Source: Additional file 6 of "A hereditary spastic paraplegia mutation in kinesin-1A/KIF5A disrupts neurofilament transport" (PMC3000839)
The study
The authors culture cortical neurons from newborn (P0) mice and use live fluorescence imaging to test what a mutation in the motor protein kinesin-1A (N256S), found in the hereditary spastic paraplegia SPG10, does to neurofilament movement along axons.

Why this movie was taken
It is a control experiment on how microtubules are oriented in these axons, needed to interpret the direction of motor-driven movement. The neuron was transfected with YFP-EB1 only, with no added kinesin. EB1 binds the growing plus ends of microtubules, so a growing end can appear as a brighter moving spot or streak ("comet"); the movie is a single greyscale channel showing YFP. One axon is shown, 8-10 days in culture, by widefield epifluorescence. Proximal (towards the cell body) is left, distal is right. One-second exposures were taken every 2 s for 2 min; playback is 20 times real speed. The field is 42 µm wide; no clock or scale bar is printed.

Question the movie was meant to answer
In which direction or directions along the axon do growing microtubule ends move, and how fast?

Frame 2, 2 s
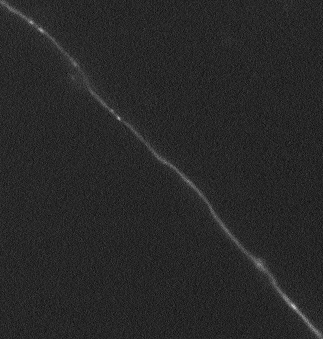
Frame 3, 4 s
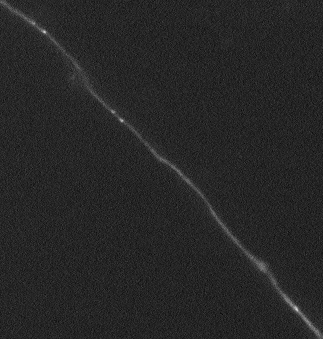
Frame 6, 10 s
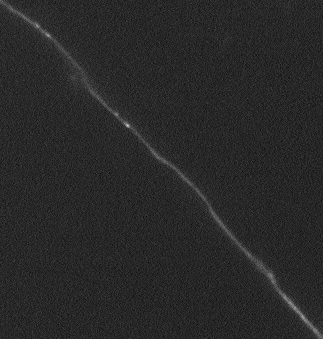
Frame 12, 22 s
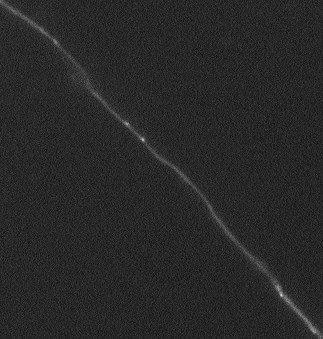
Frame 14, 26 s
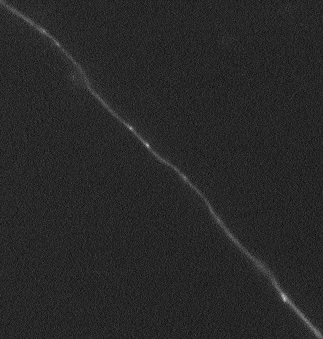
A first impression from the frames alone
Three comets first become visible at almost the same point, at 2, 64 and 76 s. Seen: the compact distal comet that appears at 2 s, the one at 64 s and the one at 76 s all become distinct within roughly 0.2 µm of each other by eye, with no distinct spot there in the frame before, and each then moves distally. The notes linked only the last two. Known: in axons, microtubules can be renewed from local nucleation or rescue sites, including at presynaptic sites. Inference: this may be a repeated start site, either several new microtubules or one microtubule that shrinks and is rescued at the same point. The main rival is optical: tips may be hidden in the bright stretch and revealed only where it ends, though that stretch is less distinct at 2 s.

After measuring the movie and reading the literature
Three microtubule growth bursts share one axon spot
In one mouse axon, three of three tracked growing microtubule tips first became clearly visible within 0.16 µm of the same point, but only two of the three starts were wholly filmed, and chance or a faint unseen approach cannot be excluded.

Axonal microtubules are mostly stable, but their plus ends keep growing and collapsing. Whether growth starts anywhere or at fixed places matters for how axons renew their tracks. In this YFP-EB1 movie three comets seemed to appear at one point.

What cannot be tested comes first. EB1 does not mark shrinking ends, nothing labels nucleation or rescue, and this is the paper's only EB1 movie. The test for incoming tips is clean for only one of the two comets it can judge.

What is seen: 3 of 3 comets have their first clear position within 0.16 µm (426.4, 426.9 and 425.7 px at 2, 64 and 76 s), and all run distally at 0.13-0.20 µm/s. But the first is already weakly present at 0 s, so only two starts were filmed completely.

Could tips have travelled unseen through the bright stretch? In the four frames before the second and third comets nothing exceeds controls from the same period. Synthetic tips of amplitude 10 were caught in 6 of 6 trials; those of 5-6 were missed at the third comet's approach. Real comets dip to 11-15, so normal tips would be noticed and fainter ones might not. Against my reading, a faint residual lies on a possible path three to six frames before the second comet, above almost all controls, then vanishes before that comet appears; the third comet has no such signal. Both also start just beyond a brightness edge, which was little or absent when the first began. My earlier claim that the optical rival is excluded is withdrawn.

The second comet is last fitted 1.24 µm beyond the site at 72 s and the third starts back at it at 76 s. One end collapsing and regrowing would explain this, at 0.31-0.62 µm/s, but collapse is inferred. Local nucleation remains open. Chance does too: the triple has a 3-10% chance in this comet-rich region, two starts this close are expected about half the time, and the cluster was chosen afterwards. I saw no later start there in the last 44 s.

Figure 7A is this movie's kymograph and shows the three starts, while the text read discusses direction and speed only. The nearest opened paper reports gamma-tubulin/augmin nucleation along axons, without single-point repeats in the passages read; two closer papers could not be opened.

So the coincidence is real: three starts, one site, one axon. A local start site is the leading reading at about 45%; its mechanism is untested.

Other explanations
(1) Chance in a comet-rich region: about 30%. For: 3-10% for the triple in the distal region, and a pair as close as B and C is expected about half the time there. Against: C is the next detected start after B's within this site and follows B's loss by 4 s; one such specific return has about 4% chance, also post hoc.
(2) Dim tips hidden in the bright stretch and revealed at its edge: about 15%. For: B and C start 1-5 px distal to the edge at 421.7-424.6 px (poorly fitted in frames 31-38); faint signal 3-6 frames before B; tips below amplitude about 8 could be missed. Against: tips of ordinary brightness would be seen; the passing comet is; B's faint signal vanishes just before B appears; the edge was little or absent at A's onset (stretch/distal 1.01 narrow band; 1.06-1.12 full width; a small step of 5 at 421.9 in frames 3-10). Axon width is similar on both sides.
(3) Paused tip or tips that restart: about 5%; would need more than one, since B had left the site before C.
(4) Drift or repeated frames: rejected. Remainder: other causes.

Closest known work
Nearest opened: PMC4947180 (passages), gamma-tubulin/augmin nucleation within cultured mammalian axons by EB3 comets. Same: new plus-end-distal comets start along the axon. Differs: comet density and direction; the passages read show no repeated starts at one sub-micrometre point.
PMC7067398 (passages): comets spawn from Rab5 endosomes and Wnt-protein puncta at fly dendrite branch points, catastrophe/rescue starts excluded. Same idea of local starts; other compartment and species.
PMC4962100 (passages): EB1 in SH-SY5Y axons, rescue and catastrophe uniform along the axon. No single-site recurrence in what I read.
PMC5399302 (passages): states as background that stable seeds extend labile fragments in axons, the mechanism closest to my preferred reading.
PMC9294387 (review, passages): presynaptic microtubules are shorter and more dynamic.
PMC3260198 (search abstract only): GTP-like islands reproducibly promote rescue in vitro.
Not openable: PMC6917861 (Qu 2019, nucleation at presynaptic boutons) and PMC5045721 (Aumeier, self-repair promotes rescue).
PMC12876149 (opened): nothing relevant in the passages returned.
Left as new: only the possible sub-0.2 µm recurrence, 3 starts at one site in one axon.

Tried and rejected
Drift and repeated frames: rejected. A fixed bright particle at the site: no residual between events, though a constant one would be absorbed by the baseline. Full exclusion of the optical rival: withdrawn after era-matched controls showed a faint residual before B and a detection limit near amplitude 8. A second repeat site at 447 px (447.2, 447.9): not claimed, since linking ties the second to a weak earlier spot. The proximal end of the stretch also has one start nearby (404.7 px, frame 10), a single event that gives no repeat. Bouton identity: no marker.

